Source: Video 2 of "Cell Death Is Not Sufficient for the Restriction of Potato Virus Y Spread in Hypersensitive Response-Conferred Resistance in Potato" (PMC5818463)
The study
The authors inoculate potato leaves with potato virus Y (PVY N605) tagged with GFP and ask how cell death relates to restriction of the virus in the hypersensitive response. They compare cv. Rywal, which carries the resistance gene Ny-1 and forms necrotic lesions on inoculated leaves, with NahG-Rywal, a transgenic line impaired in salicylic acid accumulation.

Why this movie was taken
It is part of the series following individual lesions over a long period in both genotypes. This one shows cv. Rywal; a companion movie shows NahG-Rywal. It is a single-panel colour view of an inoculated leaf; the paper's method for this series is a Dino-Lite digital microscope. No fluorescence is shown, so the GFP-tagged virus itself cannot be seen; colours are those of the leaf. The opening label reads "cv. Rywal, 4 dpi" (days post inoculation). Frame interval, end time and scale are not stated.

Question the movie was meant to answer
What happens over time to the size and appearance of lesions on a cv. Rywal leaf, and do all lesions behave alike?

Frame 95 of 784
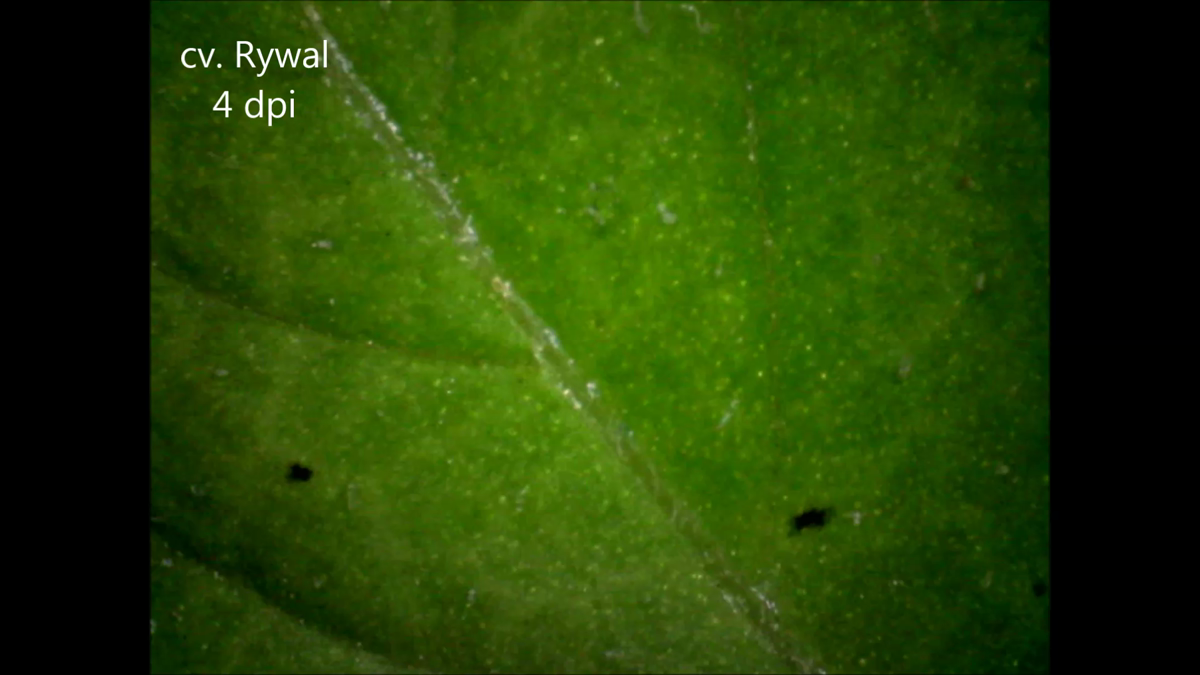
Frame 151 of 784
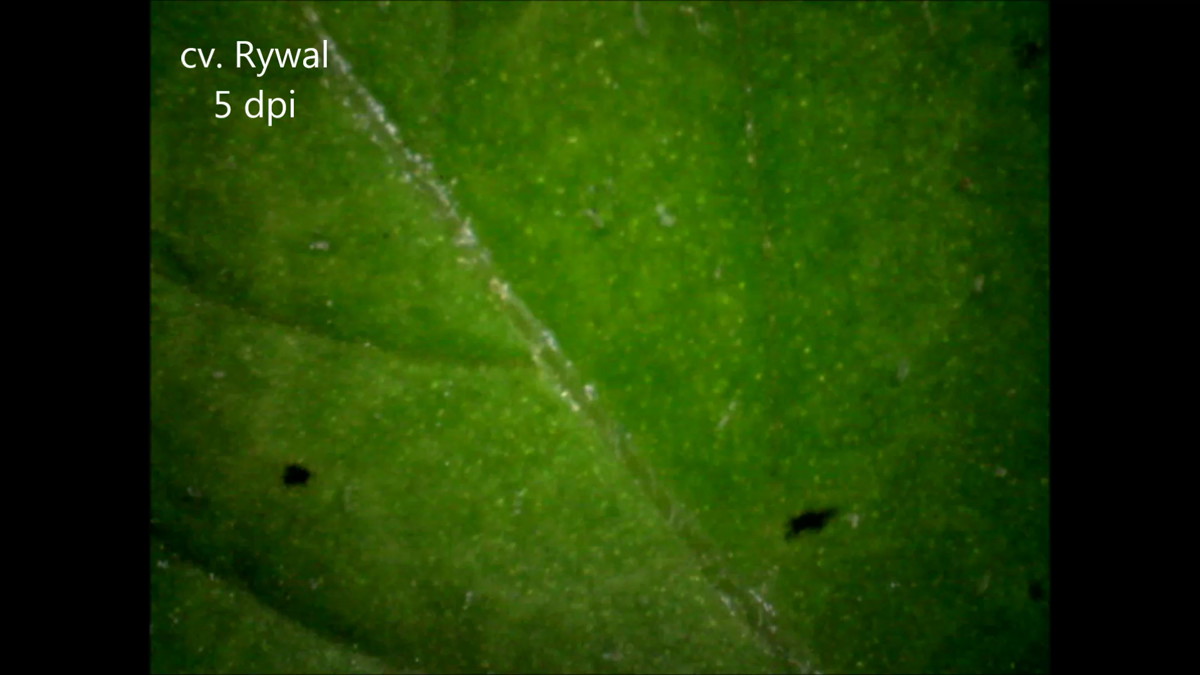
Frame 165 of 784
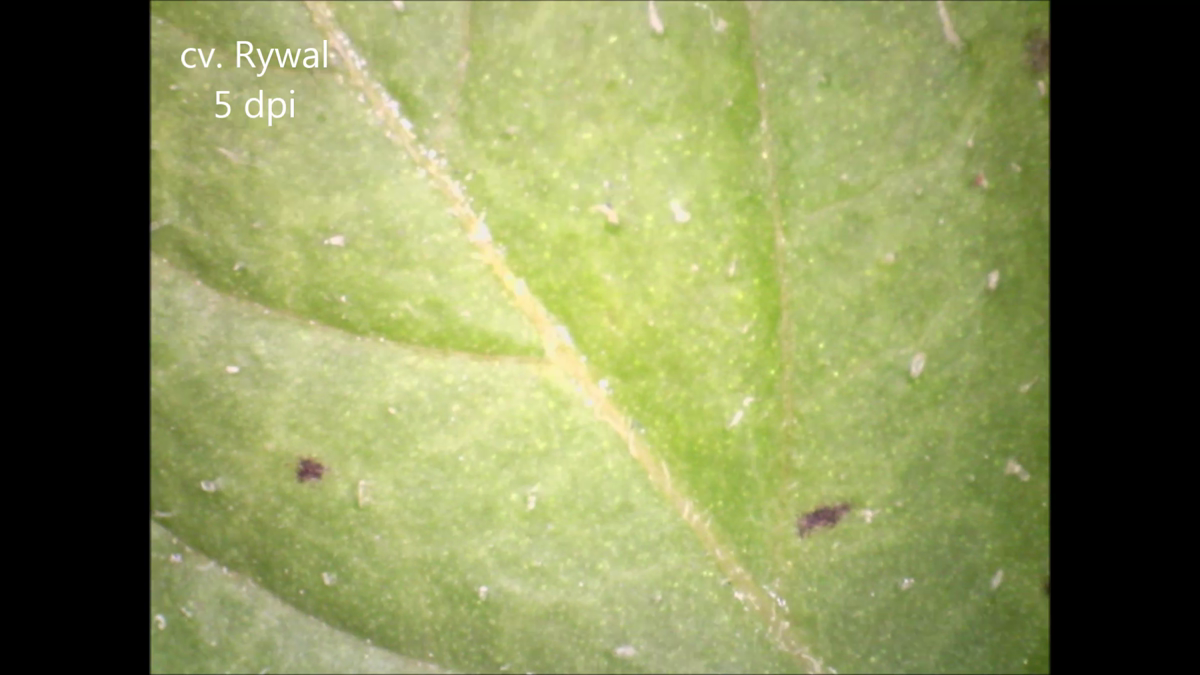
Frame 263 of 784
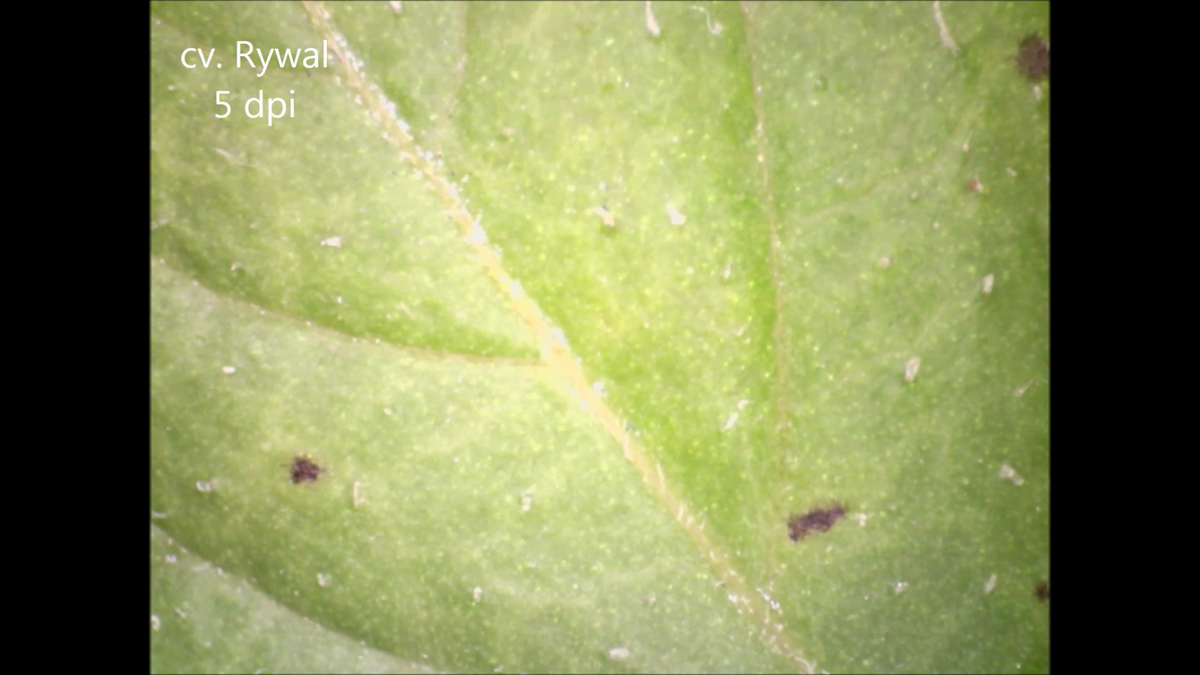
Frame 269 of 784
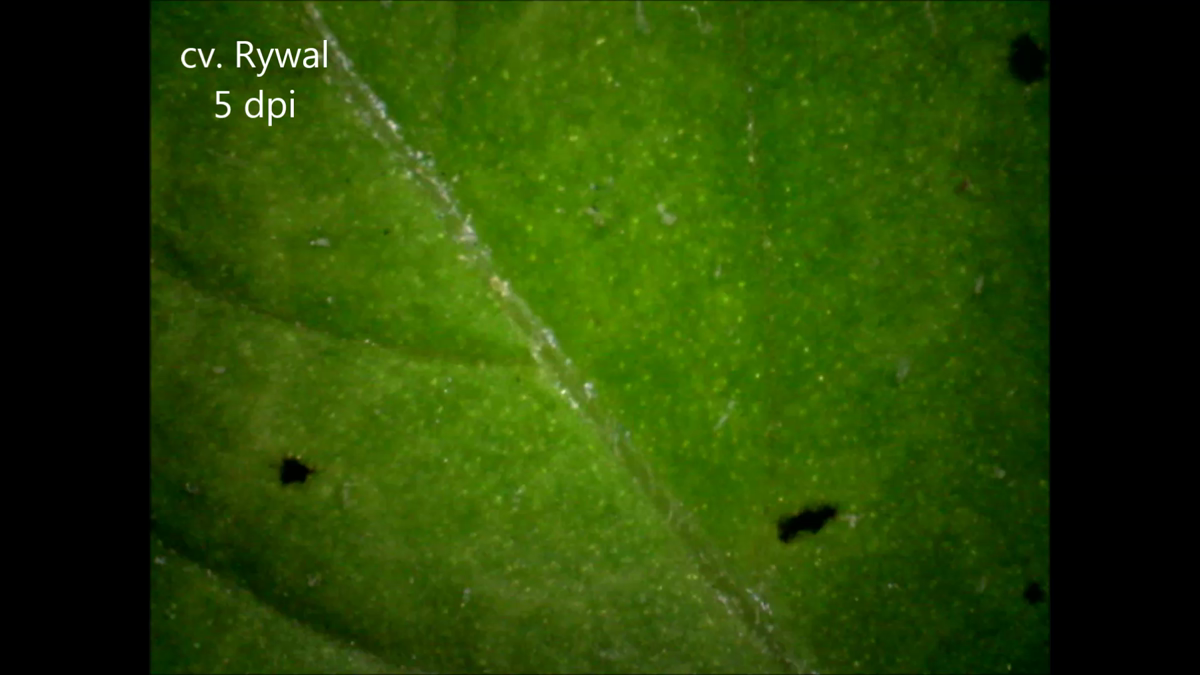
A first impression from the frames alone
Daily rhythm of lesion expansion: quiet evenings, renewed death before lights-on, fastest browning in the morning. Seen: within each steadily dim night, the notes record most of the gain in the last third (to frames 151, 323, 495 and 669). Growth continues quickly in the first lit hours (151-193, 495-530, 671-717) and nearly stops in late light (407-437, 585-615). Both lesions do this although they differ in size and shape. The pre-dawn onset under unchanged light suggests light is not the only trigger. Inference: clock-gated salicylic acid or oxidative signalling, daily changes in virus movement or carbohydrate supply, or temperature and humidity cycles. Defence is known to be clock-influenced in other plants. Contrast differs between day and night, so only within-phase rates are comparable.

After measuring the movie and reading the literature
Virus lesions on potato grow in pre-dawn pulses
On one filmed potato leaf, two dead spots caused by potato virus Y hardly grew early in each of four nights, sped up about three hours before lights-on and slowed through the day; a leaf that cannot build up salicylic acid did the same on its first two nights but not on its third.

Potato cv. Rywal answers potato virus Y with small necrotic lesions. The authors filmed them to ask whether they keep growing. On this leaf they do, in daily pulses. What drives the pulses is untested: there is one leaf per genotype, no constant-light run, no climate log and no image of the virus.

The lighting repeats every 173 frames or so, about 115 lit and 58 dim, an 8 h night. I outlined both lesions at half-depth between their own core and surroundings, so exposure does not set the edge. The last third of the night was fastest in eight of eight lesion-nights. Lesion A grew in radius at about 0-0.1 px/h early and 0.23-0.61 late; B behaved alike. The last third held 53-70% of each night's gain. Onset fell 3.9-6.2 h after lights-off, near 5 h on average, though poorly fixed for B. Morning was the fastest part of the day in seven of seven measurable lesion-days, or six of seven with a fixed threshold. 'Nearly stops' in late light is too strong.

Imaging does not explain it. Hairs and glands on the same leaf, 93-135 per night, show no late-night enlargement. There is no dawn ramp in brightness and leaf scale is steady. Lit images before and after each night confirm the gain, weakly for B on the fourth night.

NahG-Rywal cannot accumulate salicylic acid. On its first two nights the last third was again fastest in 14 of 14 lesion-nights, rising for example from 0.05 to 1.8 px/h, and lit images show the overnight gain. Salicylic acid accumulation was therefore not needed for the surge on those nights. The third night went against the pattern: two of five lesions, with total growth slowing smoothly. The fourth could not be scored. Whether the rhythm fades in large lesions is a guess.

A clock or redox rhythm, a carbon timer counting from dusk, and a chamber temperature or humidity cycle all remain open. So does the possibility that browning, not death, is rhythmic.

The paper's text and the daily stills viewed do not report the rhythm; Figure S2 shows this leaf once per day, and Figure S1 pages viewed are also daily. The nearest result is that bacterial effector-triggered death in Arabidopsis is stronger in the subjective morning. What is left as new is repeated pulses of an established viral lesion that rise before lights-on. Constant light, shifted photoperiod and logged temperature would decide the cause.

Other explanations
1. Carbon depletion timed from dusk (an hourglass, not a clock). For: onset averages ~5 h after lights-off. Against: growth stays fast in the first lit hours, though death could lag. Not separable; ~25%, inside plant timing.
2. Chamber temperature or humidity cycle. For: no climate log in the paper; Ny-1 resistance is temperature-dependent. Against: a simple step at the light switches would not give a mid-night onset. ~25%.
3. Water-soaking of margins late at night. For: would darken edges in dim light. Against: gain persists in lit frames, though for B night 4 it is only 3%. Purely optical ~7%.
4. Exposure, focus, scale, threshold. Against: hair control negative in all four Rywal nights, scale constant. In NahG night 2 leaf scale moves ~0.5% per half-night (~1% of area) while lesions gain 21-77%. ~2%.
5. Rhythmic virus spread with death following. GFP not imaged; untested.
6. Death steady, browning rhythmic. The movie reads only darkening; untested, ~15%.

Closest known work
Nearest: PMC12452835 (opened in passages). Arabidopsis; bacterial effector-triggered cell death is stronger in subjective morning than evening under constant light, depends on redox rhythm and jasmonate/ethylene, persists in CCA1ox. Same: morning-biased immune cell death. Differs: bacterium, time of inoculation, ion leakage. Left as new: repeated daily pulses of an established viral lesion, rising before lights-on, and present on two nights without salicylic acid accumulation.
PMC4982060 (opened in passages): Botrytis lesion size depends on time of inoculation in 16/8 h. Differs: necrotroph, endpoint size.
PMC5818463 (source, opened): same movie, no rhythm reported.
PMC3935562 (opened in passages): SA and Ny-1 lesions; no time-of-day result seen in the passages.
PMC13644593 (abstract only): light colour changes HR timing in tobacco; not a daily rhythm.
Ten searches gave no report of diel pulses in viral HR lesion expansion; coverage is open-access titles and abstracts only.

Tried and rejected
Red-channel areas: noisier, same trend, not used for rates. Day versus night areas compared directly: rejected, areas jump at light switches. Scripts that failed or printed nothing: part of a check; replaced by checks. NahG day rates: early-day window faster than late-day on day 2, but masks were refitted and focus changed, so not counted. NahG night 4: only one fragment measurable (1.18/1.63/1.21, last third not fastest); lesions merged or reached the border. NahG night 3: counted as non-repeat. NahG whole-field lit comparison, night 3: +10 to 14%. Leaf growth or approach to camera: rejected by patch registration. Threshold/focus drift: rejected by hair control.

